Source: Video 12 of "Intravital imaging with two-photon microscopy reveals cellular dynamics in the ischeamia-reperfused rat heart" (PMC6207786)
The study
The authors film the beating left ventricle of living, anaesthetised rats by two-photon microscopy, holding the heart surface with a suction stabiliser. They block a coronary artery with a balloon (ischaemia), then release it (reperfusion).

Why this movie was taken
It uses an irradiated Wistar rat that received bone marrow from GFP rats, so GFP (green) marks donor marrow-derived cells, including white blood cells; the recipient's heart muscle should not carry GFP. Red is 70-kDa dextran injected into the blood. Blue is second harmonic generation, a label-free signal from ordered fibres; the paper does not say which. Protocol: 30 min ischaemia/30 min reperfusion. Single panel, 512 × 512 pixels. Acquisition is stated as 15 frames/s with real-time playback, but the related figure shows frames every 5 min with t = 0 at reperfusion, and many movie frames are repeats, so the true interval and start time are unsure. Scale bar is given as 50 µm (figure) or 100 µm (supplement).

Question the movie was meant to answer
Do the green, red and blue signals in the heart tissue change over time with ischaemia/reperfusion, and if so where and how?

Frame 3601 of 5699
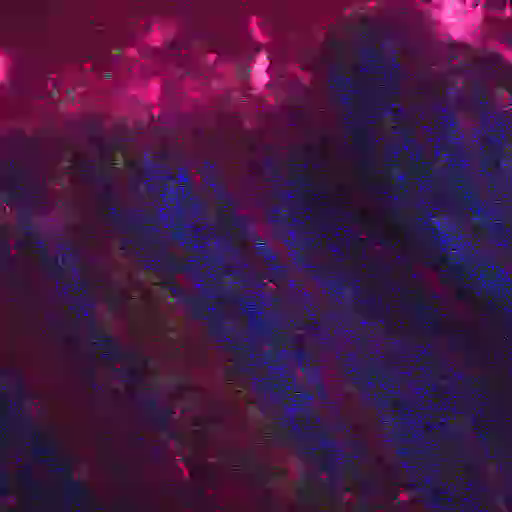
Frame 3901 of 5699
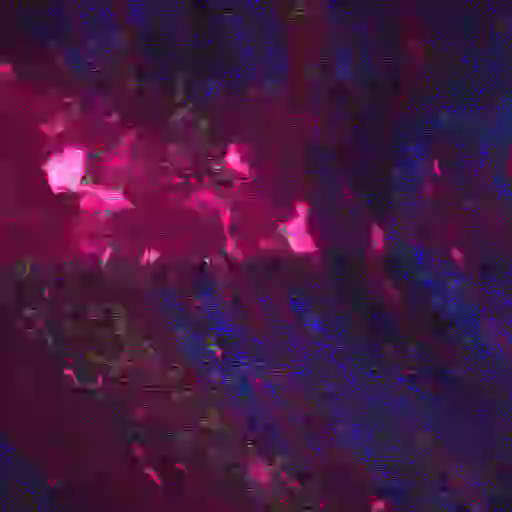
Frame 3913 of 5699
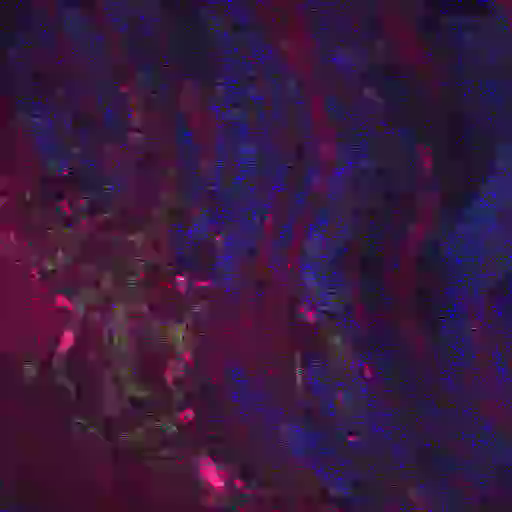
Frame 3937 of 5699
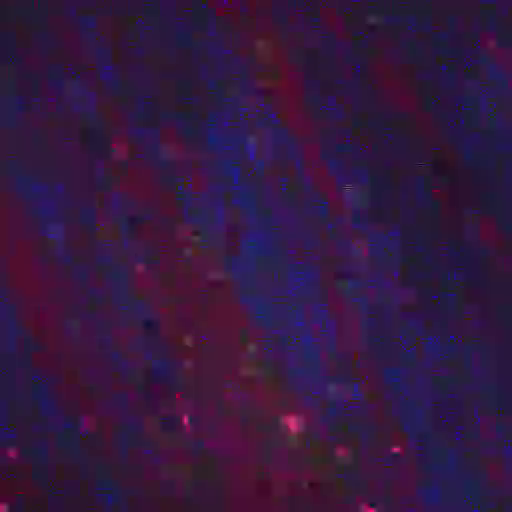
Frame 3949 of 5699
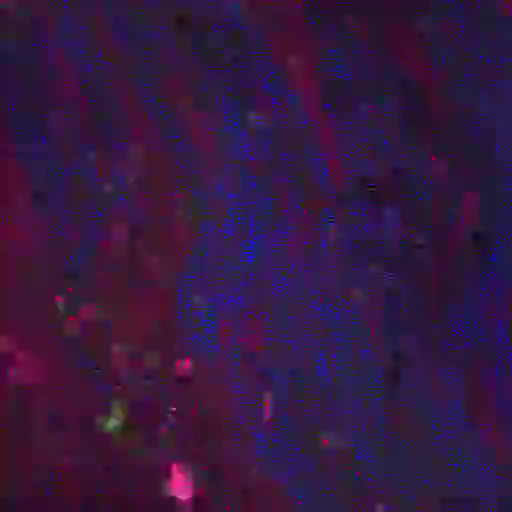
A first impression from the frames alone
Repeated layer order at the border: even fluid, very bright bodies, GFP-rich meshwork, then fibre lanes. Seen: in 3901, 4388 and 5526 bright bodies lie at the compartment border, GFP flecks crowd the adjacent strip, and ordinary fibre lanes lie farther away. In 5526 bright bodies line both borders. GFP flecks are also dense beside the dextran-rich edge at 3913. Inference: if the wall moves in depth during one scan, the image becomes a distorted depth section, and this order may reflect real layers at the heart surface. GFP cells may then be concentrated in a thin, possibly epicardial or subepicardial layer, which would explain why their counts follow depth. Bright bodies inside the compartment in some views mean the order is not perfect.

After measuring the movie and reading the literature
Heart surface may dip through one scanned image
Late in this one recording, smooth dye-filled bands edged by very bright bodies cut across the heart image, probably because the beating wall leaves the focal plane, but the marrow-derived green cells form no dependable layer next to them.

The proposed four-step order does not hold in most views. Bright bodies at the rim together with denser green cells just outside it occur in 44 of 98 testable visits. No depth stack, surface stain or second marrow-chimera movie exists to test an epicardial layer, so that part is untested.

What is seen: late in this one recording, smooth dextran-rich bands sweep across the picture, from about 1% of the image or less in frames 400-2800 to about 21% at the end. Bright bodies favour their rim in 70 of 98 visits. Size matters: 29 of 31 large bands show it, but only 16 of 29 small ones, and small ones are brighter inside. Pairing borders with images from other visits removes the rim advantage. A thin interface carrying the bodies would behave this way: a shallow crossing meets bodies everywhere, a deep one only at its edges.

Both an upper and a lower border appear in one image in 70 of 111 visits, and 60% of border pixels lie near the scan direction. Left-hand columns suggest one event every 154-167 ms, a possible rat heartbeat. But 43 of 111 visits are not mainly scan-aligned, right-hand columns disagree, and row coverage is uneven. Motion out of plane remains the best reading, about 70%; the fluid's location is inferred.

Green cells are the weak part. The band enters over a green patch on the left that is there without it and that Figure 4f shows. Corrected for site, a small pooled excess remains within about 40 pixels, but in 54 of 111 visits only, with a median just below zero. It beats shuffles at two thresholds and partly ties at the strictest. The patch is greener with the band in view in 8 of 8 late time bins, yet sharper frames yield more counted flecks, and in the sharpest quartile the difference is gone. Depth and compression cannot be separated. No second-harmonic cap marks a surface.

None of five other movies opened can test repetition. The paper reports leukocyte invasion and admits absent z information; Fig. 4f prints the patch and bright bodies but not the wide band or order. Raster lines as depth- and phase-tagged samples, and neutrophils clustering outside coronary veins, are known.

Verdict: a new example of a known imaging effect, and a caution that whole-field green may mix cell arrival with a changing tissue plane. A shallow leukocyte layer is not shown (12%).

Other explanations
1. Fixed lateral GFP patch that the compartment happens to touch, about 55% as the full account of GFP. For: same patch without compartment and rising by 2700-3300 before most visits; order in 44 of 98. Against: site-corrected pooled excess. 
2. Video compression and sharpness, about 35% that it explains all the visit-linked GFP rise, alongside rival 1. For: rho 0.70, no difference in the sharpest quartile. Against: visit density higher in three of four quartiles and a remaining visit effect in regression (t 2.7-3.8, 6.0 for a smoothed green measure; non-independent frames). 
3. Large surface vein or chamber lumen entering focus, about 20%. For: even dextran signal. Against: over half the image at times and rare before frame 2800. 
4. Oedema or bleed opening within muscle, about 15%. For: late growth. Against: it comes and goes over similar muscle views between sampled frames. 
5. Colour spill from bright bodies: explains part of the 0-10 px rise; masking them leaves the smaller excess. 
6. An epicardial layer specifically: untested; lack of a blue cap is weak evidence against, limited by codec colour mixing.

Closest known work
Nearest: PMC7010807 (passages opened). Same: each raster line has its own Y, depth and heart phase, and lines can be sorted into volumes; also neutrophils leaving coronary veins and clustering after reperfusion. Left as new: only this accidental example, with bright bodies at the rim in 70 of 98 visits of one movie. 
PMC6207786 (source, opened): same movie, cell accumulation, z limitation. 
PMC4428079 (passages opened): residual axial motion remains and changes the imaged plane. 
PMC6803816 (passages opened): mouse beating heart at about 25-35 µm depth; multiphoton attempts limited by residual motion. 
PMC11367956 (passages opened): suction window, second harmonic and GFP neutrophils between fibres; no depth order found there. 
PMC6534576 (passages opened): whole-heart neutrophil maps at 24 h and 5 d by injury zone, not a surface layer early. 
PMC6901937 (passages opened): review of this stabiliser; no layer order in passages read.

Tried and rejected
Raw distance profile alone: confounded by the shared left side. Near against middle distance: 66 of 111 visits, and only 49 of 110 below the compartment. Site and distance each explain under 1% of block-level variance. Blue cap: not found. Heartbeat estimate: consistent only in left columns, and even-phase assumption fails; two separate bands in one column seen in 2 of 130 late frames. Masks catch some vessels, e.g. frame 3301. A check was a script error with no result. Beat-to-beat sequence could not be followed because only every 10th frame is kept.

